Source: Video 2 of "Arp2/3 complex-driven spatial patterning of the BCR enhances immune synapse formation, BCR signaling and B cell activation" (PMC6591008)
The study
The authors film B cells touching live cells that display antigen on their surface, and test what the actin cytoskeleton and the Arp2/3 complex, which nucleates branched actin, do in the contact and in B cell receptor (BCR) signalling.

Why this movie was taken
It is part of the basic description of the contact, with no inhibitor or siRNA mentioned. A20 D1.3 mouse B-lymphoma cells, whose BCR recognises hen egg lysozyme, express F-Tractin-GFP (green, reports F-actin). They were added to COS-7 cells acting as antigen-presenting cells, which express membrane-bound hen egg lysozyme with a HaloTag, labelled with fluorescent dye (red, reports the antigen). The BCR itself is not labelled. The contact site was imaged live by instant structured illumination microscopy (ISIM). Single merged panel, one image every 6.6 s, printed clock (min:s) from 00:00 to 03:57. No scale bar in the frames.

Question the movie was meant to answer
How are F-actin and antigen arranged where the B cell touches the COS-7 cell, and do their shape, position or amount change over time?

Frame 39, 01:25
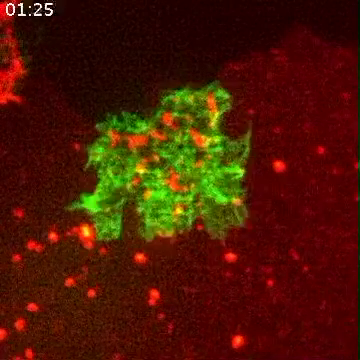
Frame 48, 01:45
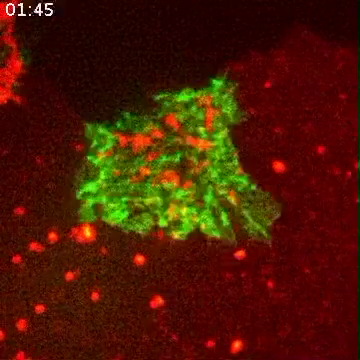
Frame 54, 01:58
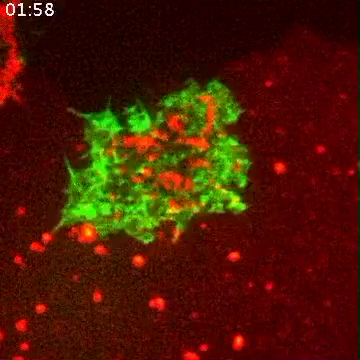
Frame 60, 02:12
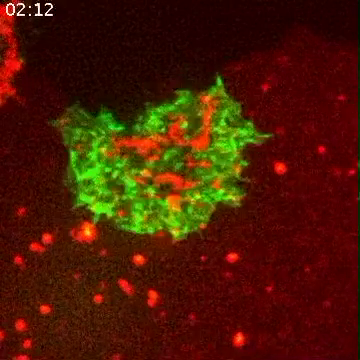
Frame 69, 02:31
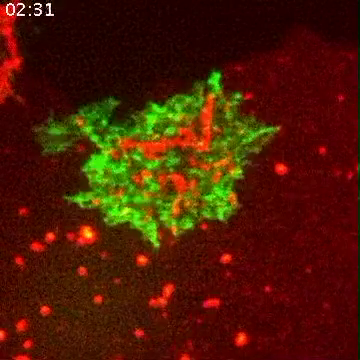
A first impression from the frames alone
Gathered antigen forms a near-right-angled band with straight arms instead of a rounded cluster. Seen: one arm starts as a row of clusters by about 01:12–01:25 and the other as a streak from the margin side at 01:25. They meet at a corner by about 02:05. Both arms stay straight and in nearly the same place until about 03:04, then the corner opens into a loop. Inference: freely coalescing clusters in a fluid membrane pulled to one centre should round up. Straight, durable arms suggest a linear template or barrier, such as a COS-7 stress fibre or membrane ridge, a B cell actomyosin bundle, or a fold between the two membranes. Caution: the arms lie close to the image axes, so scan or compression effects could exaggerate their straightness.

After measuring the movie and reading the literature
Gathered antigen briefly forms a bent band
In one filmed B cell, antigen clusters joined for under a minute into an L-shaped band lying in a low-actin strip before it widened and looped, and no other cell we viewed showed the same shape, so it is probably a passing stage of ordinary cluster merging.

The cause of this band is untested: COS-7 actin and myosin are unlabelled, only a compressed merge is available, and the shape was seen in 1 cell and in none of 11 others, only 2 of which were filmed by ISIM.

The shape itself is real. Clusters nearer the COS-7 margin line up while a streak grows from the margin side. They join at about 02:05-02:12 into an L with 81-87 degrees between its arms in frames 56-77. The upright arm is straight; the horizontal arm is rougher. Branches grow from about 02:38 and a loop is present by about 03:04-03:18, so the clean L lasts less than a minute. The authors' Fig. 1C shows it too. Both arms lie near the image axes, and antigen edges here favour those axes, so deconvolution and compression may sharpen it.

The reader argued that gathered antigen should round up, so a template is needed. Clearly curved, branched or holed antigen appears by eye in at least 4 of 11 other cells. Several others go from dots to a compact mass without such strands, including the control siRNA cells, so non-round antigen is common but not universal. In Video 1, curved strands become one holed mass after about 10 minutes.

Before contact, COS-7 antigen shows no line at the band's position, by a measure that does detect the cell margin. An unlabelled fibre remains possible.

In the B cell, the formed band lies in an actin-poor strip. Matched for distance from the contact edge, green there is about 0.7 of the local norm at frames 59-65, lower than shifted and rotated copies, while other antigen clusters in the same contact are near 1.0. Those copies overlap, and the dip weakens after frame 77. Other clusters do not sit in low actin, so this is not a rule. Green falls about 20 s before red rises on the horizontal arm, but the vertical arm shows no such relation; there green falls after antigen has gathered. The movie therefore cannot say whether the gap moulds the band or follows it.

My inference is ordinary merging, caught in a strip of cleared actin before it rounded. This agrees with the paper's account that clusters coalesce where F-actin clears. Actomyosin arcs sweeping clusters are known in primary B cells, but no arc lies on this band and it barely moves. What is left as new is one brief shape. Raw channels, labelled COS-7 actin, and many ISIM cells scored against camera axes would settle it.

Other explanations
(1) COS-7 template (ridge, fold, stress fibre), about 10%. No actin label in the COS-7 cell, so the decisive test cannot be run. Pre-contact red shows no line at the site: gradient 0.88, the 28th percentile of 741 shifted copies; brightness 13th percentile. The same measure sees the real COS-7 margin (3.15). It cannot see an unlabelled fibre. COS-7 stress fibres exist, mostly inward of the margin (Fig. 2-S3). (2) B cell actomyosin bundle or arc, about 10%. Arcs sweep clusters in primary B cells. Against: no actin line on either arm once formed and green is lower there. For: part of the vertical streak had an actin-rich edge at frames 40-43, and green on that arm was above the contact mean at frames 26-35. Myosin is unlabelled. (3) Acquisition or compression as the main cause of the straightness, about 15%; likely also a minor contributor. For: axis bias and a smaller elbow in the same orientation; rotating the sample cannot be tested. Against: ordered assembly, later bending, presence in Fig. 1C. About 5% is left for chance arrangement or causes not considered.

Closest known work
Nearest: PMC6591008 (source; opened, passages and figures): same movie; clusters coalesce in an actin-cleared centre. Left as new: only the brief straight L shape and its band-specific actin dip, in 1 cell. PMC9142150 (opened, passages): actomyosin arcs move single BCR-antigen clusters inward in primary B cells with ICAM-1; here no arc lies on the band and it barely moves. PMC6917489 (opened, passages): actin foci with linear filaments near antigen clusters; no antigen band in the passages read. PMC8076898 (opened, passages): same A20 D1.3/COS-7 system; cSMAC scored by number of clusters, not shape. PMC12107191 and PMC12993941 (search result only): mobility of antigen or ICAM-1; not the same observation.

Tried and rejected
First arm fits and flank values used misplaced boxes and were discarded for a check. A pre-contact COS-7 line: none found. Hough search for straight strands: similar 20-29 px segments in Videos 2, 10 and 11, but it split the long arms and found nothing at frames 38 and 56, so it cannot rank straightness; taken at face value it goes against the band being unusual. Green leading red: suggestive on the horizontal arm only, failed on the vertical. Five literature searches found no report of an angular antigen band.

